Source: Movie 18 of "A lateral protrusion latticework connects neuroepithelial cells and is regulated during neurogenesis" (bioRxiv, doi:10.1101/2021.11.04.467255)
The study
The authors label scattered cells in the spinal cord neuroepithelium of chick embryos by electroporation at stage HH10-12, then at HH17-18 film explants en face, looking onto the apical (lumen-facing) side. They study the shape, movement and cytoskeleton of protrusions from the apical ends of the cells (endfeet), including ones extending sideways below the adherens junctions (lateral protrusions).

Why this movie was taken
It is part of the cytoskeleton description; no drug or mutant is stated. Cells express mNeonGreen-VASP (VASP is a protein involved in actin filament elongation) and F-tractin-mKate2 (labels filamentous actin). Labelling is mosaic, so dark areas can contain unlabelled cells. Three stacked panels show the same field: top green, middle magenta, bottom merge. From the fluorophores, green should be VASP and magenta F-tractin; the panels carry no names. Frames are maximum intensity projections of deconvolved stacks, 10 s apart; the clock runs from 00:00 to 10:00 (min:s). No scale bar is visible.

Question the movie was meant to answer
Where is VASP in these cells relative to F-actin and to the lateral protrusions, and does this change over time?

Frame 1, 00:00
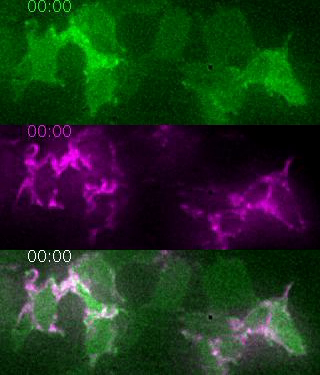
These are neuroepithelial progenitors, elongated cells whose narrow apical endfeet tile the lumen surface of the neural tube and are joined by an actin-lined belt of adherens junctions. Below that belt, endfeet can send out lateral protrusions between or beneath neighbours. In other cells VASP gathers at filopodial tips and lamellipodial edges, where it elongates actin filaments and competes with capping protein for their barbed ends [PMC7239657], so its position here should hint at where filaments are growing.

At the start, two groups of labelled endfeet bear protrusions among unlabelled neighbours. F-actin is concentrated at cell borders and in the protrusions: a curled one and a thin forked one on the leftmost cell, and a straight spike from a corner of the far-right cell. VASP instead fills the cell bodies, as expected of a partly soluble, overexpressed protein, but it also forms small puncta along the edges and at some protrusion ends, including a distinct spot at the curl's free end. The strongest overlap lies where labelled cells meet, though there both cells contribute signal and the projection merges junctional with subjunctional actin. Some rounder cells show weak VASP and almost no F-tractin, probably from uneven plasmid uptake. One frame cannot show which protrusions are growing.

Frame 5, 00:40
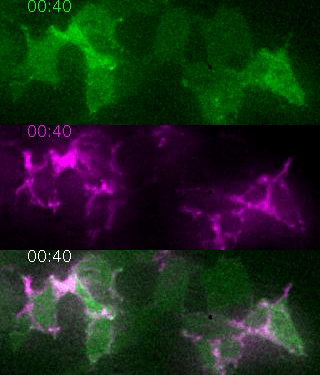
The endfeet are remodelling their protrusions within tens of seconds, quickly enough to require continuous actin assembly and disassembly. The leftmost cell's curled protrusion first uncoils into a wider loop by 00:10, then collapses by 00:20 and becomes a short, thick F-actin stub. Its VASP end spot is lost during the collapse and VASP stays weak along the stub relative to F-actin, gathering again near its end only at 00:40. This fits bundled filaments folding or being pulled back rather than elongating, though the projection cannot separate retraction from tilting out of the plane.

Next to it, the jagged F-actin at the contact between labelled cells fills in to a dense patch that also contains VASP. On the far side of the rounded cell in this group, a small projection now carries a distinct VASP spot at its end while its F-actin is faint, a pattern consistent with VASP holding growing barbed ends. A VASP-bright hook at the cell contact below it shortens to a spot by 00:40. The far-right spike persists with little VASP, so actin-rich protrusions need not be VASP-rich.

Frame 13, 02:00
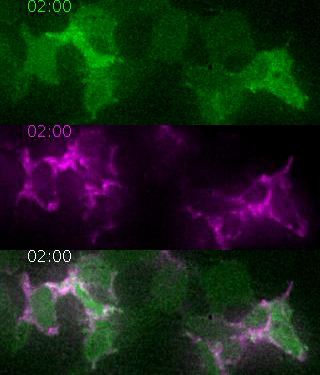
The endfeet keep recycling actin between compact patches and fine protrusions, and VASP comes and goes at individual sites. The dense patch between the left-hand labelled cells loosens into separate strands, while its edge facing the leftmost cell draws out into a thin point rich in VASP, curling back briefly at 01:20 and carrying a tip spot at times (00:50, 01:50). This fits local elongation of barbed ends, perhaps drawing on the same actin pool.

At the contact below the rounded cell, the earlier shortened hook extends again by 01:10, and by 02:00 a fine projection containing both markers reaches over the unlabelled neighbour. The lower cell also pushes out a side corner with VASP at its end, and from 01:20 short VASP-bearing prongs appear along its opposite side. Conversely, the rounded cell's VASP tip spot has faded, so tip enrichment there was transient.

The leftmost stub does not stay still: it draws out obliquely into a thin-ended protrusion from 00:50 to 01:20, then turns upright and blunt by 01:50, without a lasting VASP tip spot. The far-right spike remains stable with little VASP, whereas the opposite corner of that cell gains both VASP and F-actin.

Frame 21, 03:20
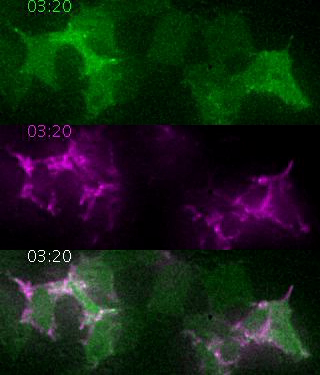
The leftmost cell restarts outgrowth from the stub it had folded back, and VASP reappears at its end. The protrusion leans outward from about 02:10-02:20 with a VASP spot that flickers at its end (02:10, 02:40, 03:00). By 03:20 it has drawn out into a thin protrusion with F-actin along its shaft and its brightest VASP spot so far near the end. VASP gain therefore accompanies re-extension here, probably by sustaining barbed-end elongation. The frames show correlation, not cause.

The neighbouring point carries a VASP tip spot at 02:10. A near-continuous F-actin strand links it to the leftmost cell's corner from about 02:20 to 02:50 and later weakens. This could be contact between protrusions, the leftmost cell's own cortex, or merely overlap in projection.

Below the rounded cell, loose actin strands align into a straighter protrusion with VASP near its end at 03:20, while the lower cell's VASP-tipped side corner withdraws. On that cell's other side, prongs containing both markers reach over the enclosed unlabelled neighbour (02:10-03:10) and then shorten. The far-right spike keeps its length until 03:10 and carries only a faint VASP spot at its tip at 03:20, so tip VASP need not mean net growth.

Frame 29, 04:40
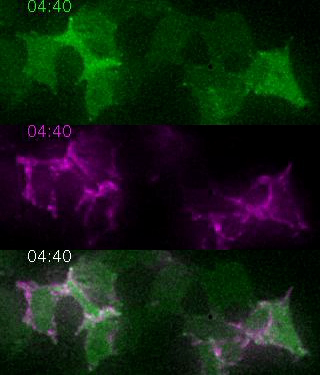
The endfeet switch protrusions between thin and broad forms, and VASP's distribution shifts with them. The leftmost cell loses the extension it had just made: its VASP tip spot is last distinct at 03:40, the protrusion shortens from about 03:50, and by 04:40 it is a blunt F-actin corner. VASP fades near the start of the shortening, while a thin F-actin protrusion is still present until about 04:20. This is the reverse of its arrival during outgrowth, though 10 s sampling cannot say which change begins first.

The straight protrusion below the rounded cell keeps a bright VASP tip until about 04:20. It then widens into a small F-actin-outlined loop by 04:30 and a thick, bent band by 04:40, with VASP spread along it. This probably reflects a change from one focused bundle to a broader actin front, or several bundles separating. From the other side of the same contact, an F-actin finger reaches over the enclosed unlabelled neighbour, with a VASP spot near its end at 03:50.

VASP spots also mark the upper corner beside the rounded cell and the lower cell's far end at 04:40. The far-right spike loses over a third of its length by 04:20 and has recovered only slightly by 04:40, while F-actin in the adjoining contact region forms an arc without comparable VASP enrichment.

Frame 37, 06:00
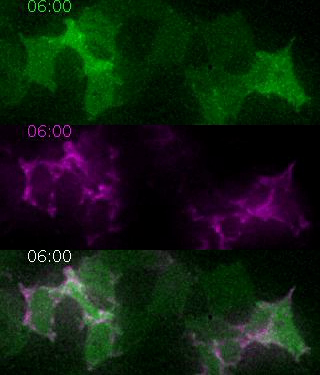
The endfoot at the upper corner beside the rounded cell folds its VASP-tipped protrusion back on itself. The tip bends sideways by 05:10 with a bright VASP spot at its end, and F-actin compacts into a knob by 05:20-05:30. The knob opens out at 05:40-05:50 and is blunt by 06:00, without the distinct spot. VASP thus stayed through the bending and was lost later, unlike at the leftmost curl, whose end spot vanished as it collapsed, so folding does not require prior VASP loss. Tip polymerisation may continue while the shaft buckles or is pulled back.

The thick band below the rounded cell withdraws from the unlabelled neighbour, its F-actin breaking into clumps while VASP remains as a broad patch at its base. On the other side of this contact, the finger over the enclosed unlabelled cell curls with a VASP-bright end at 05:10-05:20 and is nearly gone by 06:00. Meanwhile the lower cell extends a fine side projection, with a faint VASP spot near its end at 05:30.

In the far-right cell the spike stays shorter than at first but gains a VASP tip spot at 05:10-05:20, about twice as bright as its shaft, and the opposite corner splits into short actin prongs. The adjoining F-actin arc loses definition, again without matching VASP change.

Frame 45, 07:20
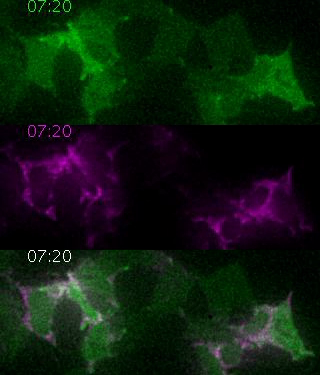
The rounded cell restarts outgrowth on its far side, near where a VASP tip spot appeared and faded earlier. F-actin there forms a small fork, a thin projection draws out from about 06:50, and by 07:20 it reaches over the unlabelled neighbour with a bright VASP spot at its end but little F-actin. This probably marks a few elongating filaments, so VASP enrichment can recur around one site. The lower cell's side projection likewise carries a VASP tip spot at 07:10.

The blunt upper corner also reactivates: it sharpens by 06:30, and a VASP-tipped side prong appears at 06:30-06:40. Separately, on the patch edge facing the leftmost cell, VASP curls into a small loop at 07:00 and an arched bulge containing both markers follows at 07:10. The bulge collapses into an irregular F-actin patch by 07:20, suggesting a brief switch to broader assembly. At the contact below, the broad VASP patch shrinks and the VASP-rich finger re-forms on its other side by 07:20.

The leftmost cell's lower corner thickens with F-actin as a VASP spot appears at its point (06:50-07:00), then dims by 07:10. The far-right spike carries a bright VASP tip from 06:10 to 07:00, which weakens as the spike shortens by 07:20. The opposite corner lengthens with VASP, and the adjoining F-actin arc re-forms without comparable enrichment.

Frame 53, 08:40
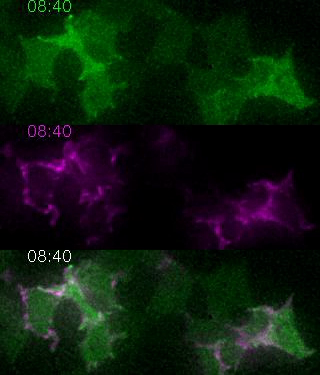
The endfeet again convert a broad actin patch into a focused protrusion. Between the left-hand labelled cells, VASP gathers at the end of a point by 08:10-08:20 while the F-actin beneath is still broad; the dense F-actin then narrows by 08:30. By 08:40 it is a thin point directed along the leftmost cell, with VASP extending toward its end and F-actin strongest nearer its base. This suggests newer, sparser filaments toward the tip, probably as a scattered network bundles or the rest disassembles.

The upper corner beside the rounded cell pushes out as a small bulge by 07:50 and carries a bright VASP spot from 08:10 onward, so tip enrichment has returned there. Across the rounded cell, the far-side projection keeps its VASP spot until about 08:10 while F-actin fills in along it, then VASP fades and by 08:40 F-actin is mostly a short rod at its base. This order fits filaments accumulating behind an advancing tip.

The leftmost cell's lower corner draws out and curls into an F-actin hook by 08:10-08:40. A VASP spot appears at the hook's end at 08:10 and again, elongated and brighter, at 08:30, but is weak in between and at 08:40, so tip VASP flickers during this outgrowth. The far-right spike shortens until about 08:10, its shaft still VASP-poor relative to F-actin.

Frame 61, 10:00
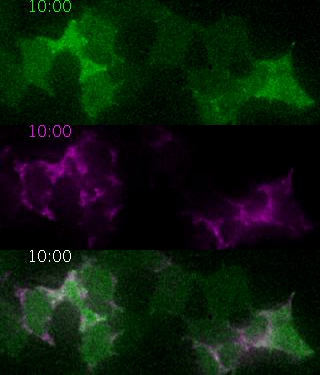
The endfeet swing back from focused protrusions to broad actin. The thin point along the leftmost cell keeps VASP toward its end until about 09:20, brightest at its tip at 09:10, and blunts by 09:30. It sharpens again with a VASP-bright end at 09:40, and by 10:00 it is a wide, irregular F-actin patch with diffuse VASP. The focusing seen at 08:40 was therefore reversible, and the return was stepwise. The upper corner loses its bright VASP spot by 09:10 as F-actin compacts into a knob, which then merges into a broader peak. Filament ends are probably being capped or drawn back into the base.

The leftmost cell's hook uncurls and shortens gradually into a stub. VASP along it is weak and the bright end spot seen during its outgrowth does not return, so here too strong tip VASP goes with extension more than with retraction.

The far-right spike lengthens again from about 09:00 and carries a distinct VASP spot at its end at 10:00, about twice its shaft signal. Over ten minutes, F-actin marks shafts, borders and patches, whereas VASP concentrates intermittently at certain tips and edges, often but not always during extension.

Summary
Neuroepithelial endfeet continually remodel actin where they meet neighbours. They draw broad F-actin patches into fine protrusions, then fold, shorten or broaden them within tens of seconds, while the cell bodies stay largely in place. The leftmost cell's curled protrusion collapsed to a stub by 00:40, re-extended with a VASP tip spot by 03:20 and was blunt without it by 04:40. Below the rounded cell, a fine protrusion became a thick band by 04:40, then withdrew by 06:00. The patch between the left-hand cells focused into a VASP-rich point by 08:40 and was broad again by 10:00. The far-right cell's spike persisted throughout but shortened and partly regrew, while its opposite corner lengthened and changed shape. F-actin marked borders, shafts and patches; VASP filled cell bodies and gathered intermittently at tips and edges. From work in other cells, VASP probably promotes elongation at barbed ends there, competing with capping protein [PMC7239657], while bundling, capping and disassembly reshape the network. The movie shows these shape changes, not those molecular steps.

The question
The movie answers partly. VASP is diffuse in cell bodies, overlaps F-actin at contacts and broad patches, and is enriched at some protrusion tips where F-actin is faint (07:20, rounded cell). Shafts are often VASP-poor, as in the far-right spike at 00:00 and 10:00. The distribution changes: the leftmost cell's tip spot flickers from 02:10, is strongest at 03:20 and is gone by 04:40. Tip VASP often accompanies extension, but loosely: it stayed at a folding tip (05:10) and flickered on a growing hook (bright at 08:30, weak at 08:40). In a companion movie of VASP at adherens junctions, spots sit at the same vertices of straight-edged endfeet for ten minutes, so the changing tip spots here probably lie mostly away from the junctions. Overexpression, no volume marker, and projection without a junction marker limit this; I cannot firmly assign protrusions below the adherens junctions. Field-average F-tractin signal also falls to about 40% and VASP to about 55%, so the two cannot be compared directly between early and late frames.

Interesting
1. One spike lasted ten minutes beside rapidly remodelled protrusions, yet its length was not fixed: it lost over a third by 04:20, partly recovered, shortened again by 08:10 and regrew by 09:20. A VASP tip spot came and went (05:10-05:20, 06:10-07:00, 10:00). Its base may be stably bundled while its tip turns over. Persistence and length change are clear; the reason is unknown. Photobleach F-actin in its shaft and measure recovery, and stain for bundlers such as fascin.

2. On the leftmost cell's hook, tip VASP flickered during outgrowth (06:50-07:00, 08:10, 08:30) and was weak as it shortened (08:50-10:00). In frog growth cones only 9 of 76 filopodia advanced in step with tip VASP, and others extended independently of it [PMC5626553]. Brief VASP bursts could drive growth, or formins or other Ena/VASP proteins could share it. I am fairly sure of the spots, less so of true growth, because tilting could mimic it. Image endogenously tagged VASP with a membrane marker in 3D and correlate tip signal with tip speed.

3. VASP spots returned near earlier sites: the rounded cell's far side (00:40, 07:20) and the upper corner (04:40, 08:10). Certain corners may retain regulators, perhaps at junctional vertices. I am fairly sure of recurrence, unsure that it exceeds chance. Map spot positions against a junction marker in many cells and compare with randomised positions.

